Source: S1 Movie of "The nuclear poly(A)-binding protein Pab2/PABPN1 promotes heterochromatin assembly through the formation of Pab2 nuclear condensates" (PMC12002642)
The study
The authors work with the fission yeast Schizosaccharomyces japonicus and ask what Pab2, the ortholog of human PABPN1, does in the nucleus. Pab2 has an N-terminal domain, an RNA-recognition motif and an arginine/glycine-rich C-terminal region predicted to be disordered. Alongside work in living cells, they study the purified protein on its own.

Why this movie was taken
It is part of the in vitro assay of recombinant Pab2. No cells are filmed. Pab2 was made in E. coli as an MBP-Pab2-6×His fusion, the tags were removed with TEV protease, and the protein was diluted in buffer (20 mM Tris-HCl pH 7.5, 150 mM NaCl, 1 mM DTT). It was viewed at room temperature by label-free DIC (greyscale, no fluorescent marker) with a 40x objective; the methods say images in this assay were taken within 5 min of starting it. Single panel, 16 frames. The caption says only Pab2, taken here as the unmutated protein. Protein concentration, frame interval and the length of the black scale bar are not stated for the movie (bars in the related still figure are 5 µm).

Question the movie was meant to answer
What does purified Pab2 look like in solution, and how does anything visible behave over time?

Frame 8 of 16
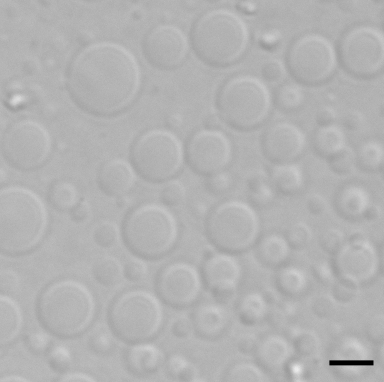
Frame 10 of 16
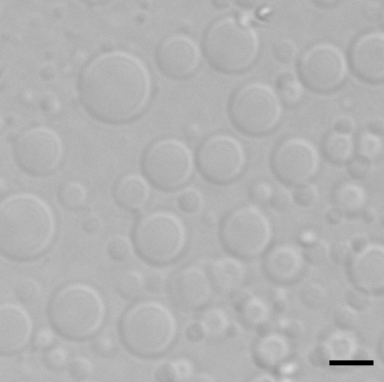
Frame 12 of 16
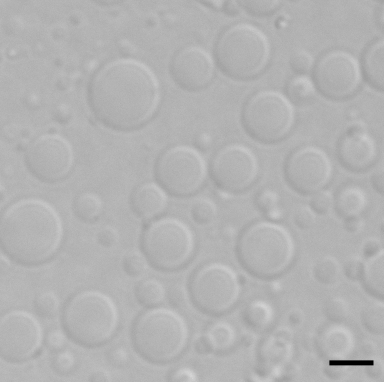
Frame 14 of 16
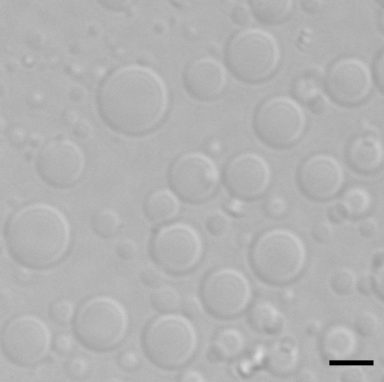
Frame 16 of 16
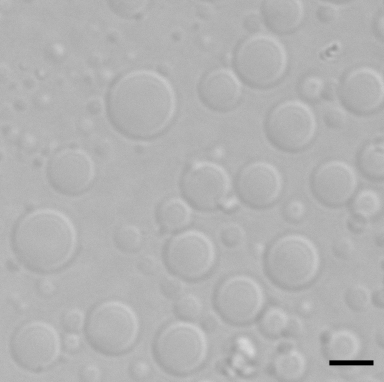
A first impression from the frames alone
Drift is size dependent: larger droplets lag and smaller neighbours overtake them. Seen, by rough reading of positions: all droplets move the same way, but not equally. From frame 9 to 16 the two largest travel about two-thirds of a scale bar to slightly under one, most medium droplets about one, and two small ones (the upper droplet that closes on its larger neighbour, and the one at the lower left of the central pair) about one and a quarter or more. Near neighbours of different size differ, so uniform stage drift cannot be the whole cause. Inference: larger droplets have probably settled and feel friction or wetting on glass, while smaller ones ride in faster fluid. This differential drift would bring unequal droplets together and could set the encounter rate, so coarsening here may be partly flow-driven. Sliding under gravity down a tilted slide would more likely favour the large ones.

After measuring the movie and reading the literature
Droplet drift follows layers, not simply size
In a drop of purified Pab2 protein the big droplets drift more slowly than the sharp small droplets first picked out, but across a wider set of droplets size predicts speed hardly at all, and many small, mostly blurred ones first moved backwards, which suggests (but does not prove) that liquid moves differently at different heights in the sample.

The movie shows purified Pab2 droplets drifting to the lower right. The first reader saw large droplets lag and small neighbours overtake them. What is needed to prove a cause, a z-stack, a fixed reference, the frame interval or a second chamber, does not exist here, so the cause stays untested.

The sighting holds for the droplets it was based on. In 19 sharp droplets picked by eye, frames 9-16, the two largest moved 0.69 and about 0.86 scale bars, other large ones 0.92-1.35 and small ones up to 1.8; radius explains 89% of the variance and position 10%. The relation is also there among 13 large droplets alone.

It does not hold as a rule for the field. An unbiased tracker with forward-backward checks followed 32 droplets of all kinds, and size explained 1% of the variance in speed (rho -0.14, p=0.43). Some of the smallest droplets were slow. In the frames before, about 5-9, 11 of 19 small droplets moved against the drift and 0 of 7 large ones did. Many of these later turned round, as can be followed by eye and in single tracks.

Small droplets with bright centres, a sign of lying out of focus, were slower than other small ones: median 4.1 against 8.5 px/frame, 8 and 13 droplets, p=0.002, with overlap. This suggests, but does not show, that height matters: liquid moving at different speeds, and for a time in opposite directions, at different levels. The fit is weak. Centre signal explains 20% of the variance, and with radius and position 31%. An earlier sorting by eye looked cleaner than it was. Friction or wetting of large droplets may contribute, but no contact with glass can be seen, and it does not account for backward-moving small droplets.

The idea that drift brings droplets together has one clear example. Droplet J and a droplet moving the other way closed from 152 to 39 px and were one by frame 12. Two other closing pairs had not fused by the end. Whether flow sets the rate of coarsening is untested.

The paper uses the movie only to say that droplets fuse. Fig 4F, S4 Fig, the readable rebuttal and a keyword search of the text contain nothing on drift. The nearest paper opened, PMC12262706, treats Brownian motion of whole condensates as a confound. What remains is a modest caution: fusion in a wet mount may be helped by sample flow.

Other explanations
1. Friction or wetting holds large droplets back while small ones ride faster fluid (first reader), about 20% as main cause; may coexist. FOR: L1 and L2 are slow in the sharp subset. AGAINST: slow and backward small droplets; large ones keep moving at differing speeds; no contact area visible.
2. Flow varying across the field, about 12% as sole cause. FOR: position R2 0.11 over 32 droplets and 0.61 in a small-droplet set with uncertain tracks. AGAINST: R2 0.10 in the sharp subset; neighbours move in opposite directions.
3. Tracking error or selection, about 5% for the reversal and more for the strength of the size relation. The 19 droplets were chosen by eye, and rho -0.94 shrinks to -0.14 in the wider set. The wider set has minimum match scores of 0.61-0.93. The reversal is visible by eye.
4. Uniform stage drift alone, <2%: opposite directions in the same frames. A common part cannot be excluded.
5. Sliding down a tilt, about 1%: larger ones should go faster.

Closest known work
Nearest opened: PMC12262706 (passages): motion of whole FUS condensates in vitro distorts measurements and is cured by tethering to passivated glass. Same: droplet motion as a confound. Differs: Brownian, not directed or reversing. Left as new: one movie in which condensates of one protein drift in opposite directions and pairs meet.
PMC5613015 (passages): unequal sizes raise collision rates and impact velocities in turbulent flow; simulations with heavy particles (density ratio 1000), so a different regime.
PMC11480758 (passages): condensates wetting glass; fusion assays may need surface treatment. No drift.
PMC11919390 (abstract only): condensate contact angles.
Height-dependent speed in shear is established fluid mechanics (not retrieved). Searches 13, 14, 22-25, 29 and 30 found no closer case.

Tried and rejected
Whole-frame registration mixed the layers. The first tracker was biased to forward motion and mis-tracked some objects. An automatic extrema tracker showed opposite motion in frames 1-7, but blob sign did not separate speeds in frames 8-14 and droplet rims contaminated it. The eye-sorted groups of a check overstated the split; in that a check of 5 'flat/dark' droplets (Q, Z) were also moving backwards in frames 4-8, when the image strip shows them with bright centres. Q later sped up with a flat centre, but G and Z change appearance or identity near frames 7-9, so a within-droplet test is not established. Zoom as the cause of changing distances was rejected.

